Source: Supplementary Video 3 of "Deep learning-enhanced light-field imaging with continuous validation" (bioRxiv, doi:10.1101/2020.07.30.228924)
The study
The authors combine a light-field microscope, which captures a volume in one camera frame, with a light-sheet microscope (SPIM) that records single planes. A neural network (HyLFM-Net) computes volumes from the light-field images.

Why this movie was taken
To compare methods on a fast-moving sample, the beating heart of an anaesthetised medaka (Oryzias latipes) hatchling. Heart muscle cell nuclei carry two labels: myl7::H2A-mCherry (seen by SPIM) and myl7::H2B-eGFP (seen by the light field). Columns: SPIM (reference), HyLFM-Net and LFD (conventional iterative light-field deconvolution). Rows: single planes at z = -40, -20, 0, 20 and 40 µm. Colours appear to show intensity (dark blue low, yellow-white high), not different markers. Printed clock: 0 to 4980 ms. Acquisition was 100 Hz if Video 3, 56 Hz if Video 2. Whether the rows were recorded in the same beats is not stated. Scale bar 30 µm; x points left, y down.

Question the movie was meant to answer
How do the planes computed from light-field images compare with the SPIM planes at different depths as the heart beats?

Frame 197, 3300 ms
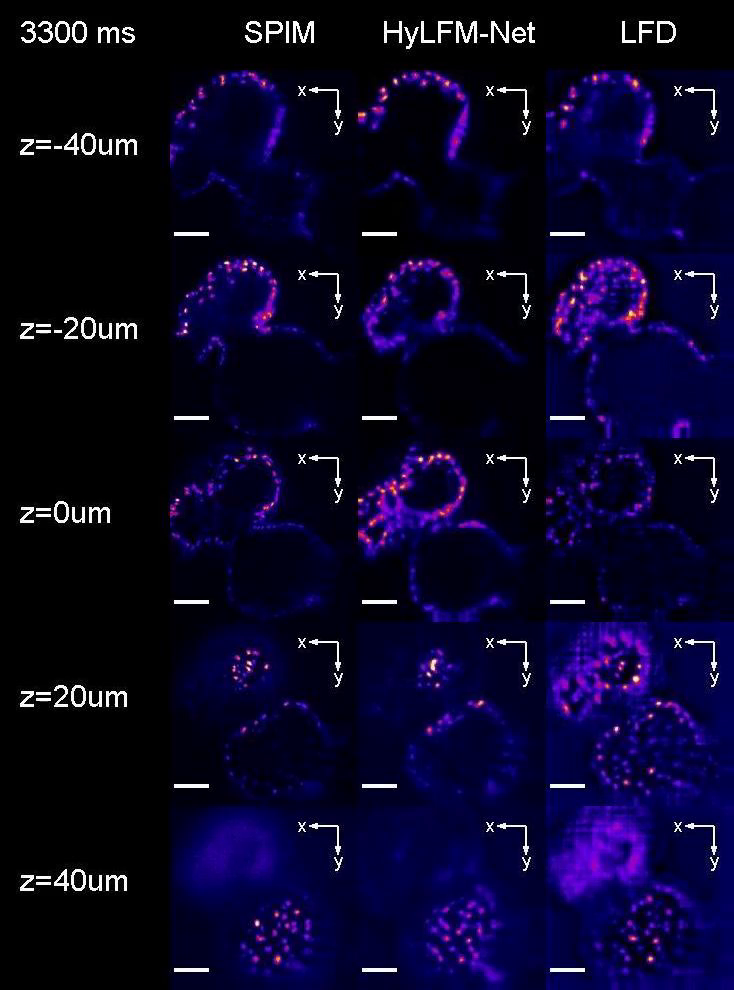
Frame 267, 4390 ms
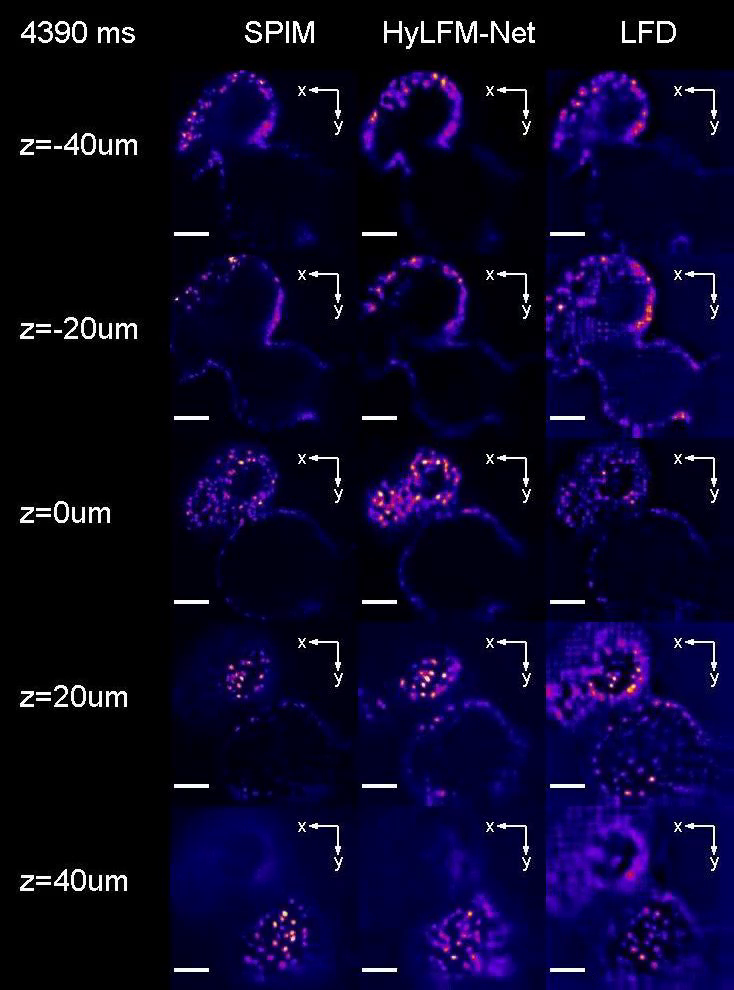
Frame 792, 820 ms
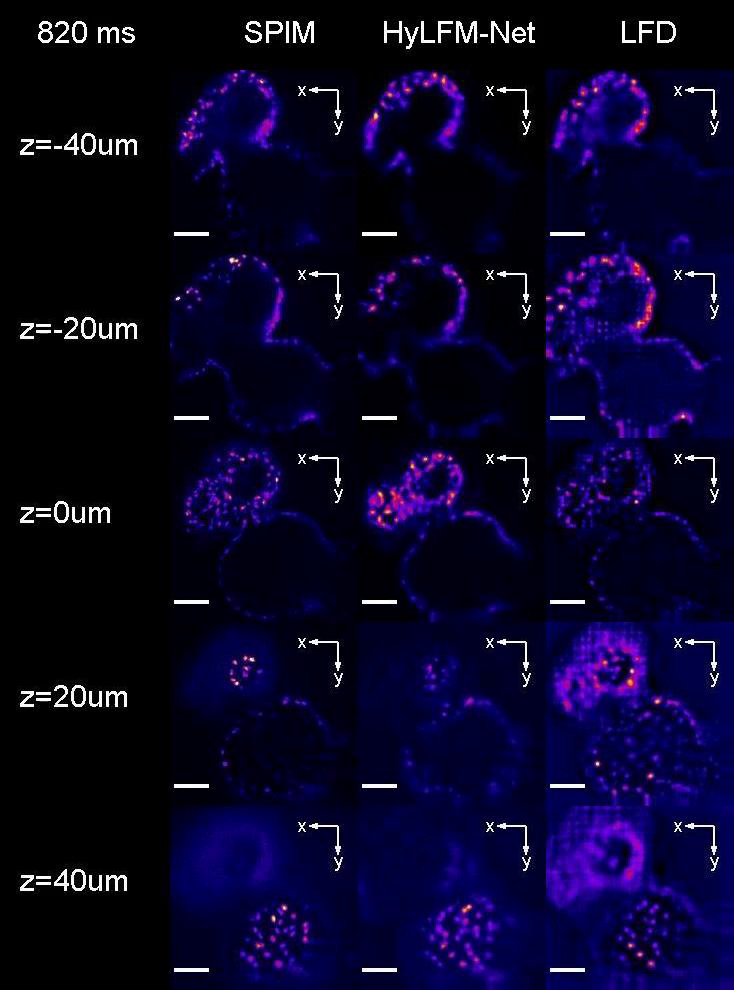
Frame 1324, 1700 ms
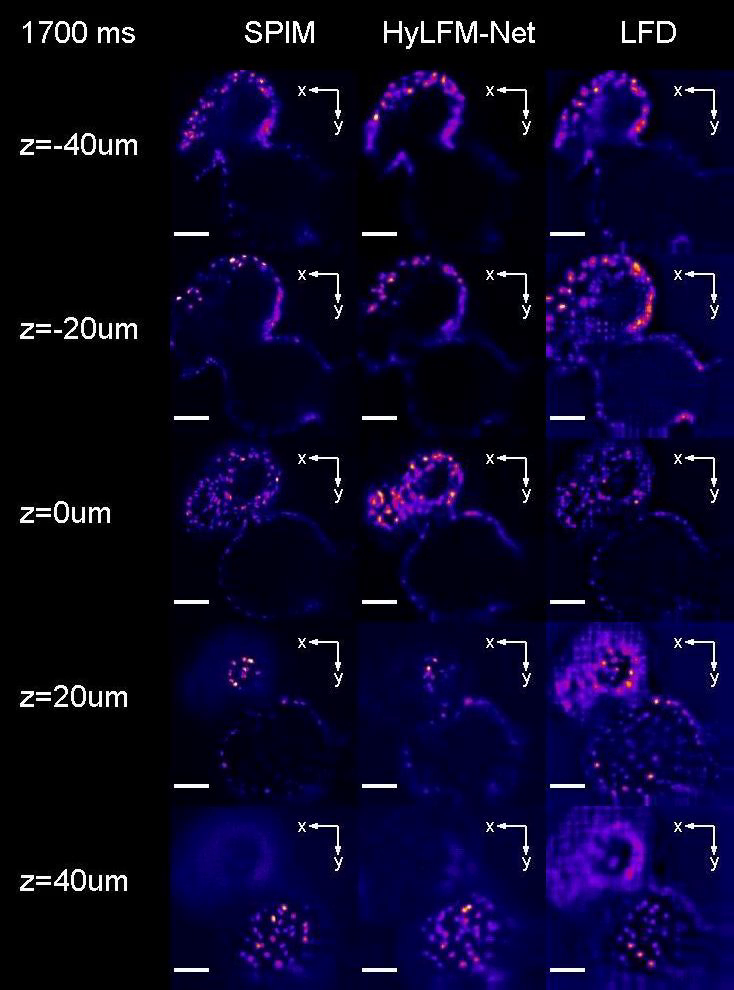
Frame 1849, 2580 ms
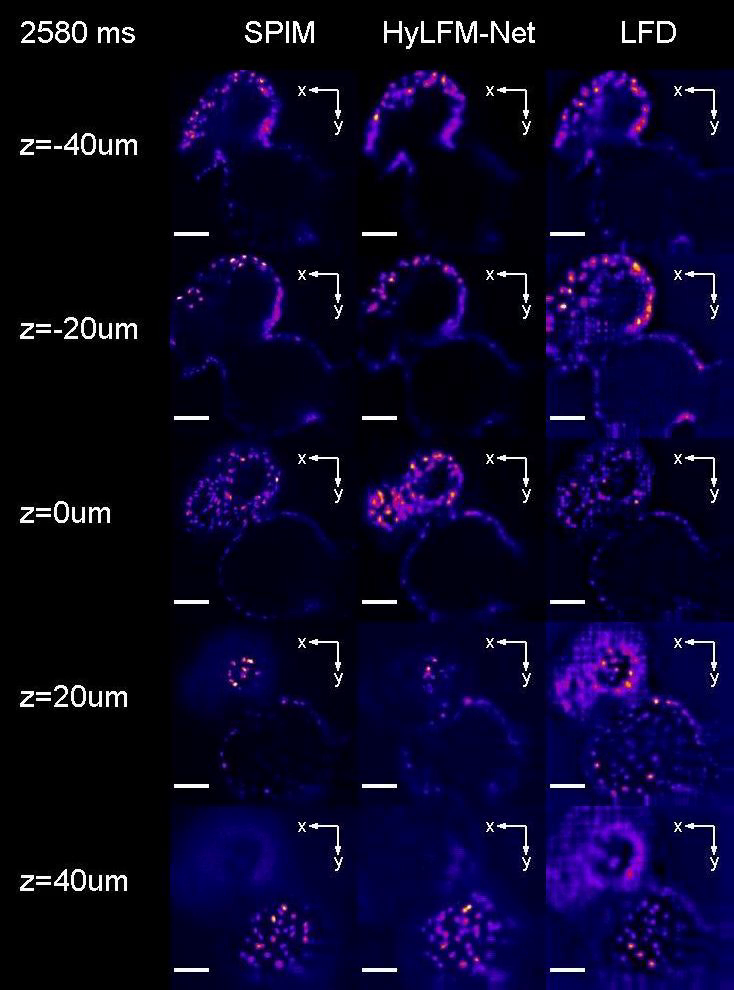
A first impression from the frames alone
The canal-side atrial wall seesaws: toward the atrium as the atrium squeezes, back toward the ventricle as the ventricle shortens. In the frames, the top of the atrial arc lies close under the compact ventricle (frames 1131, 1319), moves away from it while the atrium draws in (1225), and returns. The shifted state recurs at frames 95, 283, 1790, 2827 and 3109. By eye the shift is roughly a third to a half of the 30 µm scale bar. At frame 660 the ventricle is already wide but the wall has barely shifted, so the shift seems to follow atrial shortening more than ventricular size. Inference: each chamber pulls the shared canal toward itself, so ventricular ejection could help stretch and refill the atrium. The notes proposed this pull but did not point to a displacement.

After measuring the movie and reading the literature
Fish heart canal shifts between its contracting chambers
In a young medaka's beating heart, the atrial wall beside the opening between the two chambers moves about 16 µm toward the atrium on every beat and back again; much of this is the atrium shrinking on all sides, and whether the contracting ventricle helps pull the atrium open was not tested.

What could not be tested comes first: no movie blocks a chamber, measures inflow or tracks nuclei in 3D, so the claim that ejection helps refill the atrium stays open.

The motion itself is real. In the light-sheet plane at z=0, recorded with another label and optics, the canal-side atrial wall moves 15.6 µm on 11 of 11 beats; the network gives 16.7 µm, deconvolution 15.6 µm. The remark about frame 660 holds in the averaged beat: the ventricle has regained 68% of its range while the wall has moved 2.6 of 14.6 µm.

Much of this is the atrium shrinking. All five other wall positions measured also move inward, by 12-17 µm, though not in step: the top wall is furthest in 40 ms before the bottom wall. At z=0 the canal mouth is in plane only around atrial systole, so part of the changing gap to the ventricle is a change in what the plane cuts. The one canal lip that could be followed there moves about 3 µm out and 8 µm back.

Video 2 shows the canal better, in one plane where both lips stay visible. They move 20 and 27 µm, so the junction does translate. The two lips differ. The lower lip makes about 19 of its 27 µm while the ventricle re-expands and the atrial top wall has barely moved; the cusp moves mainly with atrial systole. That goes against the reader's view that the shift follows the atrium more than the ventricle, for that lip. Both lips return with ventricular shortening, half-way at 0.23 and 0.25 of a beat against 0.25.

Timing of the atrial wall points both ways. In Video 2 the top wall starts back before the ventricle (0.07 against 0.15, n=9), but the bottom wall starts back after it (0.20). In the main movie top wall and ventricle are not separable (34 and 37 ms), and left and bottom walls follow (46 and 45 ms). Early relaxation and ventricular help are both possible. In Video 1 the outline notch between the chambers moves with ventricular extent, weak support since no cell was tracked.

The source passages, Figure 2 and captions do not report this motion; SI Figures 7 and 8 were not opened as images. Mammalian atrioventricular-plane motion is standard, and a canal cell has been tracked in 3D in zebrafish larvae. What is left is a measured medaka example with lip-by-lip timing.

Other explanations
1. Ventricular ejection pulls the canal and helps stretch/refill the atrium (reader). FOR: lips return with ventricular shortening; in Video 2 the far (bottom) atrial wall returns after the ventricle (15% at 0.196±0.038, 50% at 0.310±0.023, ventricle 0.148±0.013 and 0.250±0.017); in the main movie left and bottom walls also start back after the ventricle on average (46 and 45 against 37 ms). AGAINST: in Video 2 the top atrial wall starts back before the ventricle (0.069±0.013, n=9); this gap is about 1.6 acquired images, in 1 wall of 1 movie, and is not resolved in the main movie. Decisive tests (blocked ventricle, inflow) could not be run. About 20%.
2. Different wall segments sliding through a fixed plane. FOR: at z=0 in the main movie the canal mouth is in plane only around atrial systole, so part of the changing gap is change of plane. AGAINST: in Video 2 both lips stay in plane all beat; the all-depth outline in Video 1 also moves. 3D tracking not possible here. About 15% as main cause, likely a contributor in the main movie.
3. Network or display artefact. AGAINST: SPIM, HyLFM and LFD agree within about 1 µm. Below 2%.
4. Whole-sample motion. AGAINST: opposite atrial walls move in opposite directions; ventricular top moves about 2 µm per interval. Below 3%.

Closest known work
Nearest: PMC10283270 (opened passages): 3D tracking of cardiomyocyte nuclei in zebrafish larvae at 3 and 7 dpf, including one representative atrioventricular-canal cell; the atrial cell moved most. Same: nuclear label, larval fish, canal and atrial displacement over a beat. What is left as new: only the medaka case and the phase of the two canal lips relative to the two chambers, which the passages read do not give.
PMC5330030 (opened passages): human MRI; atrioventricular plane moves as a piston toward the apex in systole and back in diastole, with an atrial-contraction component. Same principle; differs in species, scale, heart form.
PMC8284633 (opened passages): hybrid light-field/light-sheet zebrafish, segmental ventricular wall velocity; no canal displacement in the passages read.
PMC12241113 (abstract opening only): atrial stretch follows apical descent of the mitral annulus, so the proposed pull is an accepted idea in mammals.
PMC4328963 (abstract opening only): piston/hydraulic description of the plane.
PMC7912383 (opened passages): sought a non-contracting-ventricle test; says vmhc is needed for its chamber's contractility, no atrial-filling data.

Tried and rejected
Ventricular area by filled mask at z=0 gave a constant value (threshold below background); edge position used instead. Optical flow of the left lip drifted onto the atrial wall before contraction and was not used. First Video 2 lip measure was clipped at y=405, redone. Upper-notch detection in Video 1 failed and beat detection there was irregular. Beats are too regular to separate atrial from ventricular causes. Video 2's printed clock (about 160 ms per beat) does not fit 56 Hz, so its timings are beat fractions; about 20 images per beat limit resolution to about 0.05. Searches for a non-contracting ventricle and fish suction filling found no direct test; the published version of the source was not found. My first draft called the atrial walls' motion simultaneous and cited the bottom wall as evidence against ventricular help; neither stands, and both are corrected here.

